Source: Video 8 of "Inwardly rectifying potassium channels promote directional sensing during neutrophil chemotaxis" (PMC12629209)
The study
The authors film neutrophils moving in living zebrafish larvae, alter potassium channels with drugs and mutations, and use light-gated channels to test what the voltage across the plasma membrane does in cell migration.

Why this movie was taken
It is one of a set in which different parts of a migrating neutrophil are lit. Neutrophils in the head mesenchyme, migrating spontaneously, express CoChR-mCherry from the lyzC promoter (Tg(lyzC:CoChR-mCherry)pu42). CoChR is a blue-light-gated cation channel meant to depolarize the membrane; mCherry, shown in grey, marks the cell and does not report voltage. A 445 nm laser (3 s exposure) is aimed at a small region; a box marks the frame and region. The text describes a target on one side of the cell body, about one-third from the front, whereas the caption says pseudopod. Spinning-disk confocal z-series, single panel, about 10 s between frames; printed clock 00:00:00 to 00:09:33 (h:min:s). Scale bar 10 µm.

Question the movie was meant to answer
Does lighting one region of a migrating neutrophil change its shape or movement, and if so where, how soon and for how long?

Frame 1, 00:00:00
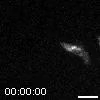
This neutrophil patrols the loose head mesenchyme of a larva, with no wound calling it. In migrating neutrophils generally, Rac and PI3K signalling drives branched actin at a leading pseudopod, while RhoA and myosin II contract the rear, and the two ends inhibit each other so that one front usually dominates. Potassium channels help keep the inside of the plasma membrane negative. The experiment asks whether that voltage also instructs polarity: CoChR, opened by a 445 nm pulse over one region, should admit cations and depolarize the membrane. In so small a cell, voltage may spread almost everywhere within milliseconds, so a local response could instead reflect local ion entry, such as calcium; mCherry cannot separate these.

No stimulation box is present, so this is the baseline. The cell is already elongated, a bent body roughly 18 µm long and about 5 µm wide, as expected of a cell squeezing through tissue. CoChR-mCherry is concentrated in a mid-cell patch, probably an internal membrane pool or folded membrane, and is dimmer toward both tapering ends. One still cannot establish which end leads. Another labelled cell, probably a neutrophil, just enters the field beside it.

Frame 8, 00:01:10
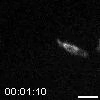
The neutrophil is remodelling its two ends without a light stimulus, since no stimulation box has appeared. The end nearer the neighbouring cell draws in by about 1.5-2 µm, mostly in the first 20-30 s, and swings into line with the body, so the bent cell straightens. The opposite end then pushes out a thin process, advancing about 2 µm between roughly 40 and 60 s. Retraction before extension would fit actomyosin contraction at a rear followed by actin-driven protrusion at a front, making the thin end the provisional leader. A narrow tip can also be a tail, however, and net displacement is only a micrometre or two, slow for a neutrophil, so polarity may still be unsettled.

CoChR-mCherry changes from one concentrated patch to a broader distribution through the mid-body, at times around a dimmer centre that is probably the nucleus. Internal membranes are probably rearranging as the cell straightens; this reports no voltage change. Any light response must exceed this spontaneous remodelling over tens of seconds.

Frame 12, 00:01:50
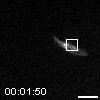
The neutrophil is extending a leading edge before any light can have caused it. The thin end advances about 2.5-3 µm, mostly after 00:01:30, and its base fills out into a broader process, while the opposite end stays almost still. The body lengthens from roughly 17 to 19 µm, so this is stretching more than whole-cell travel. Actin assembly probably drives the thin end, with rear adhesion or delayed contraction holding the other; this strengthens the earlier guess that the thin end leads.

At 00:01:50 the stimulation box appears over one flank of the mid-body, with its front edge about a third of the way back, matching the text's target rather than the pseudopod tip. CoChR there should open within milliseconds, but actin and myosin usually need seconds to reorganise. The cell looks slimmer and bows around the lit flank, yet one frame partly covered by the box cannot show a response. The test is whether this front now continues, stalls or is replaced.

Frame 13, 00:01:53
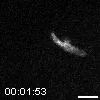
The neutrophil surges into its existing front just after the pulse and raises a second protrusion on the lit flank. In the 3 s on the clock the leading tip gains about 2 µm, more than in any 10 s step before, and swings roughly 15° toward the lit side, while the opposite end stays put. The pulse has therefore not stopped the old front. CoChR-mCherry rises severalfold in that front but hardly at the rear. A brighter display explains only part of this, since the background rises about 1.4-fold, so membrane and cytoplasm have probably moved forward; it does not report channel opening.

A ragged bulge about 1.5-2 µm high also stands out at the front edge of the target. It is absent at 00:01:40, even allowing for the display change, and the part of this spot left clear by the box outline was still nearly empty at 00:01:50, so most of it probably rose during or just after the pulse. Cation entry through CoChR, by depolarizing the membrane or admitting calcium, could have triggered local actin assembly. Rising within 3 s is fast for actin pushing alone, so a pressure-driven bleb is also possible, as is a change of focus. A true response should grow or persist; a passing ruffle should vanish.

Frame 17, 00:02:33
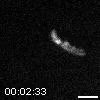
The neutrophil has not turned the bulge on its lit flank into a new leading edge in the 40 s after the pulse, but its existing front has turned toward that side. The bulge keeps a height of about 1.5-2 µm for the first 10 s, then sinks to a rounded bump of roughly 1 µm. Its ragged outline suits an actin ruffle better than a smooth bleb. A light-triggered protrusion that lost out to the existing front would look like this, but so would an unrelated ruffle.

The original front still dominates: its tip advances about 2 µm and broadens by the end, while the rear hardly moves. Its heading swings on by about 10° until 00:02:13 and then holds, so the front now points 20-30° nearer the lit side than just before the pulse, while the body behind keeps its axis. The front had drifted only about 10° the same way in the minute before light, so the pulse may have strengthened a turn already under way; a curved tissue path is the main alternative. From about 00:02:23 the body narrows just ahead of the bump, and CoChR-mCherry is brightest immediately in front of this neck. Local cortical contraction or a tight gap in the tissue could produce the neck, with membrane probably crowding ahead of it.

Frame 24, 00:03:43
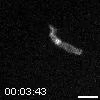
The neutrophil has dropped the protrusion on its lit flank but keeps its front turned toward that side. The bump flattens within 10-20 s, so by about a minute after the pulse no new front survives there. The cell then repeats its pre-pulse sequence: the rear shortens by roughly 1.5-2 µm, mostly by 00:02:53, while the front stalls; after 00:03:13 a thin process shoots out about 2 µm within 10 s and creeps on. Myosin contraction at the rear followed by renewed actin assembly at the front probably explains this order.

The thin process itself leans a little back from the lit side, and a faint lobe beside it on the lit side at 00:03:43 suggests the front is splitting. The leading third as a whole nevertheless stays turned at least 20° closer to the lit side than before the pulse, so the turn has outlasted the bulge. That fits either a lasting bias from the light or a front following a bend in the tissue. The stall could be a delayed light effect, but similar pauses came before the pulse. The bright CoChR-mCherry pool stays fixed while both ends move, so the mid-body may be held in a tight tissue gap.

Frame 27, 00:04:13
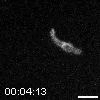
The neutrophil is giving up its front: about 2 min 20 s after the pulse, the leading process collapses. The split tip first holds for about 20 s, then, between 00:04:03 and 00:04:13, retracts roughly 2-2.5 µm into one blunt finger. The rear shifts by only about half a micrometre, so the cell shortens from about 21 to 18 µm by losing its front rather than advancing its rear. Loss of Rac-driven actin assembly or weak adhesion, with contraction pulling the tip in, could explain this.

The concentrated CoChR-mCherry pool also disperses backward from 00:04:03, leaving a brighter rim around a dim oval, probably the nucleus, as the mid-body widens slightly. Membrane and cytoplasm are probably shifting rearward, so the earlier idea that the pool was pinned in a tight gap now looks weaker. This could precede repolarization, but no new front is visible. Because fronts stalled before the pulse too, a delayed effect of light remains unproven.

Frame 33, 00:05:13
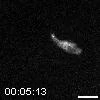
The neutrophil appears to be turning its old front into a rear. The leading process retracts gradually by another 2.5 µm or so and, mainly after 00:04:43, thins from a blunt finger to a narrow stalk with a bright CoChR-mCherry tip. As it withdraws, it swings about 20° back toward the body axis, undoing much of the earlier turn toward the lit side. The stalk resembles a uropod or retraction fibre, where folded membrane collects as cortex contracts, so RhoA-myosin activity has probably replaced Rac-driven actin assembly there.

Meanwhile the cell body thickens, less by growing wider (about 5.5 to 6 µm at most) than by carrying that width rearward: from about 00:04:53 the flank near the former rear, on the side that was lit, bulges outward. Contraction of the stalk is probably pushing cytoplasm into the body, though local actin assembly could also lift this flank. The former rear has not advanced, so reversal is incomplete.

This supports the earlier suggestion of repolarization. Coming over three minutes after a 3 s pulse, it could equally be a spontaneous turn: in zebrafish motor neurons CoChR currents decay within tens of milliseconds of light-off (PMC7170653).

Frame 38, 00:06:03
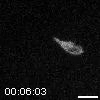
The neutrophil continues to reverse its polarity, and its former rear is now starting, slightly, to advance. The stalk shortens first, by about 2 µm overall and mostly between 00:05:23 and 00:05:33. From about 00:05:43 the opposite end creeps outward by a little under 1 µm and broadens. The flank bulge merges with this end, giving a teardrop-shaped cell with a blunt leading side and a tapered tail. Myosin contraction in the stalk probably drives cytoplasm forward, with actin assembly perhaps beginning at the blunt end, although no distinct pseudopod is visible.

CoChR-mCherry loses its bright mid-body patch and outlines a dim oval near the blunt end, so the nucleus has probably moved toward the new front. The bright stalk tip fades by 00:05:23, which weakens the earlier folded-membrane reading, but the tapering still suits a uropod.

The slow, sequential turn, four minutes after the pulse, does not reveal whether light caused it.

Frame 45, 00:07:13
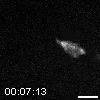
The neutrophil now commits to its new polarity: the former rear becomes a working front that splits in two. Little moves until 00:06:33. By 00:06:53, the blunt end has replaced its rounded edge with two lobes, clearly separated by a notch at 00:07:03; each advances about 1 µm. The tail tip starts forward as the lobes form, from about 00:06:43, and gains roughly 1.5 µm by 00:07:13, so both ends finally travel in the same direction. Rac-driven actin assembly at two sites, with myosin contraction drawing in the rear at the same time, probably explains this, although a tissue obstacle could also notch the front.

The dim oval becomes indistinct as the lobes form, probably because the nucleus shifts or deforms. CoChR-mCherry collects at the tail base and in one lobe, suggesting membrane crowding there, not voltage.

These lobes provide the distinct protrusions missing earlier, strengthening the reversal reading. Five minutes after the pulse, neither lobe can be credited to light. Faint signal entering ahead is probably another neutrophil.

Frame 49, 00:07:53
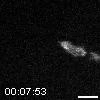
The neutrophil is merging its split front into one blunt edge and drawing in its tail, so the reversed polarity holds. The notch between the two lobes shallows, and by 00:07:43 a nearly straight margin joins them. By 00:07:53 the side lobe's corner has pulled in, while the lobe aligned with the body creeps on by only about half a micrometre. Actin probably filled the notch before one protrusion site prevailed, although a persistent obstacle now looks a less likely cause of the split.

The tail tip moves forward about 1.5 µm, mostly after 00:07:33, and its base rounds up around the CoChR-mCherry-rich patch as the body slims. Myosin contraction probably gathers membrane and cytoplasm there. The rear is therefore catching up with a slow front.

Between 00:07:43 and 00:07:53 the cell ahead, probably a neutrophil, extends a process by about 3 µm and stops only 1-1.5 µm away. The neighbour, not this cell, closes most of the distance. Contact or signalling is not shown, but its approach is another possible influence on this front besides light.

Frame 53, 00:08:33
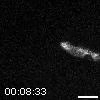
The neutrophil narrows its blunt front into a process reaching toward the neighbouring cell, and the two now appear to meet. The gap shrinks from about 1.5 µm to 1 µm by 00:08:13 and is bridged by CoChR-mCherry signal at 00:08:23. By 00:08:33 a thin neck, probably about 2 µm of new protrusion, runs from one side of the front while its other corner stays behind. Actin assembly has probably become focused there, guided by contact, a secreted attractant or a shared tissue gap. Both cells carry the same marker and may overlap in depth, so true contact and ownership of the bridge remain uncertain.

A small flank protrusion near the front appears at 00:08:03, fades by 00:08:23 and is gone at 00:08:33, consistent with one front outcompeting another. The tail advances about 1 µm early, then pauses, keeping its CoChR-mCherry-rich patch, so the body stretches rather than travels. More than six minutes after the pulse, the neighbour is a more immediate candidate cue than light.

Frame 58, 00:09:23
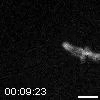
The neutrophil has not settled on one front: while it thickens its link with the neighbour, it also pushes out a separate process from the corner left behind. That corner sharpens by 00:08:53 and is a thin spike about 2.5 µm long by 00:09:03; its tip creeps out by roughly another half to one micrometre by 00:09:23, growing faint and ragged. Actin assembly probably drives it, perhaps exploring another tissue gap. A smaller bump rises on the opposite flank from about 00:08:43 and persists, though it could belong to either cell. The earlier reading of protrusion focused into a single winning front was therefore premature.

The narrow neck widens to roughly 2 µm or more, and the brightest CoChR-mCherry shifts from the body to its base, so membrane and cytoplasm are probably flowing into it. The cells now appear continuous, but overlap in depth still prevents proof of contact. The tail gains only about 1 µm, so the body is still barely travelling. More than seven minutes after the pulse, this branching resembles exploration or a response to the neighbour, and its timing offers no support for a light effect.

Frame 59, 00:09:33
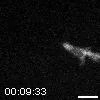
The neutrophil ends the movie still branched, with no single front in command. The process from its corner lengthens by roughly 1 µm in 10 s, faster than before, and becomes a clearer, continuous arm, so actin assembly there is probably still under way. The link toward the neighbour looks slimmer just ahead of the body, while CoChR-mCherry stays brightest at the fork and the opposite bump fades. The earlier suggestion of cytoplasm flowing into a widening link is therefore weakened. The tail barely moves, so the forked front is not yet pulling the body forward.

Across the movie, two changes are candidates for a light response: the small bulge seen on the lit flank within 3 s and lost within about a minute, and the turn of the existing front toward the lit side by 20-30° within about 20 s, which lasted until that front withdrew. The reversal came minutes later and resembles spontaneous turning. One cell, with no voltage readout or unlit control, cannot show that depolarization caught hold of any of these; repeated pulses and channel-free controls could.

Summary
A migrating neutrophil generally pushes with Rac-driven actin at the front and squeezes with myosin II at the rear, each end suppressing the other. This cell stretched and shortened repeatedly but ended close to where it began. Before light it was already extending a thin front (to 00:01:50). Just after the pulse, at 00:01:53, that front surged about 2 µm, filled with CoChR-mCherry and began to swing toward the lit side, and a ragged bulge stood on the lit flank. The bulge sank by 00:02:33 and was soon gone; the turned front persisted, paused, regrew and split by 00:03:43. It collapsed from about 00:04:03 and thinned to a tail-like stalk by 00:05:13. The former rear crept forward from 00:05:43 and formed two lobes by 00:07:03, completing a slow reversal. The neutrophil then met or overlapped a neighbour from about 00:08:23 and finished forked at 00:09:33. Contraction replacing actin assembly in the old front probably drove the reversal, but neither actin, myosin nor voltage was imaged.

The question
The movie answers partly. Lighting one flank was followed by two changes. First, a bulge of about 1.5-2 µm stood at the target's front edge at 00:01:53, within about 3 s; it was absent at 00:01:40, smaller by 00:02:33 and lost about a minute after the pulse, without becoming a front. Second, the existing front turned 20-30° toward the lit side, about half of this by 00:01:53 and nearly all by 00:02:13, and stayed turned until it withdrew after 00:04:03. It had drifted about 10° the same way in the minute before light, so the pulse may have strengthened a turn already begun, or the tissue path may curve. The box outline partly hid the bulge site at 00:01:50, and the display brightened between the two frames. In another cell of this study, the voltage reporter ASAP3 dimmed about 40% inside the lit box and about 10% outside in the stimulation frame, then recovered there within about 20 s; this fits a brief, mainly local voltage change, unless the laser dimmed the reporter directly. The collapse over two minutes later, among pauses also seen before the pulse, cannot be assigned to light. One cell and one pulse, without a matched control, show timing, not cause.

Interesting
1. The neutrophil lost its old front well before building a new one: collapse began near 00:04:03, and distinct lobes appeared near 00:06:53. Neutrophil-like HL60 cells reversed by receptor activation at the rear do the opposite, the rear gaining front character first and stretching the cell (PMC8595366). Front loss here may release a shared inhibitor or limiting resource. I am fairly sure of the order, unsure of the cause. Imaging actin and myosin reporters in unlit cells would test it.

2. A neighbour closed most of the gap in one 10 s step (by 00:07:53), and the neutrophil's reversed front then reached toward it and forked where they met (00:08:23 to 00:09:33). Contact or a secreted cue could split a front. Confidence is low, because both cells carry the same marker and may overlap in depth. Differently labelled neutrophils at high axial resolution would settle contact; blocking chemoattractant receptors would test signalling.

3. CoChR-mCherry left the mid-body as the old front collapsed (from 00:04:03) and was enriched near the new tail by 00:07:53. Membrane or internal pools may shift with polarity. Redistribution is moderately certain, its meaning uncertain. A separate membrane marker and a cytosolic volume marker would distinguish channel sorting from folding or thickness.

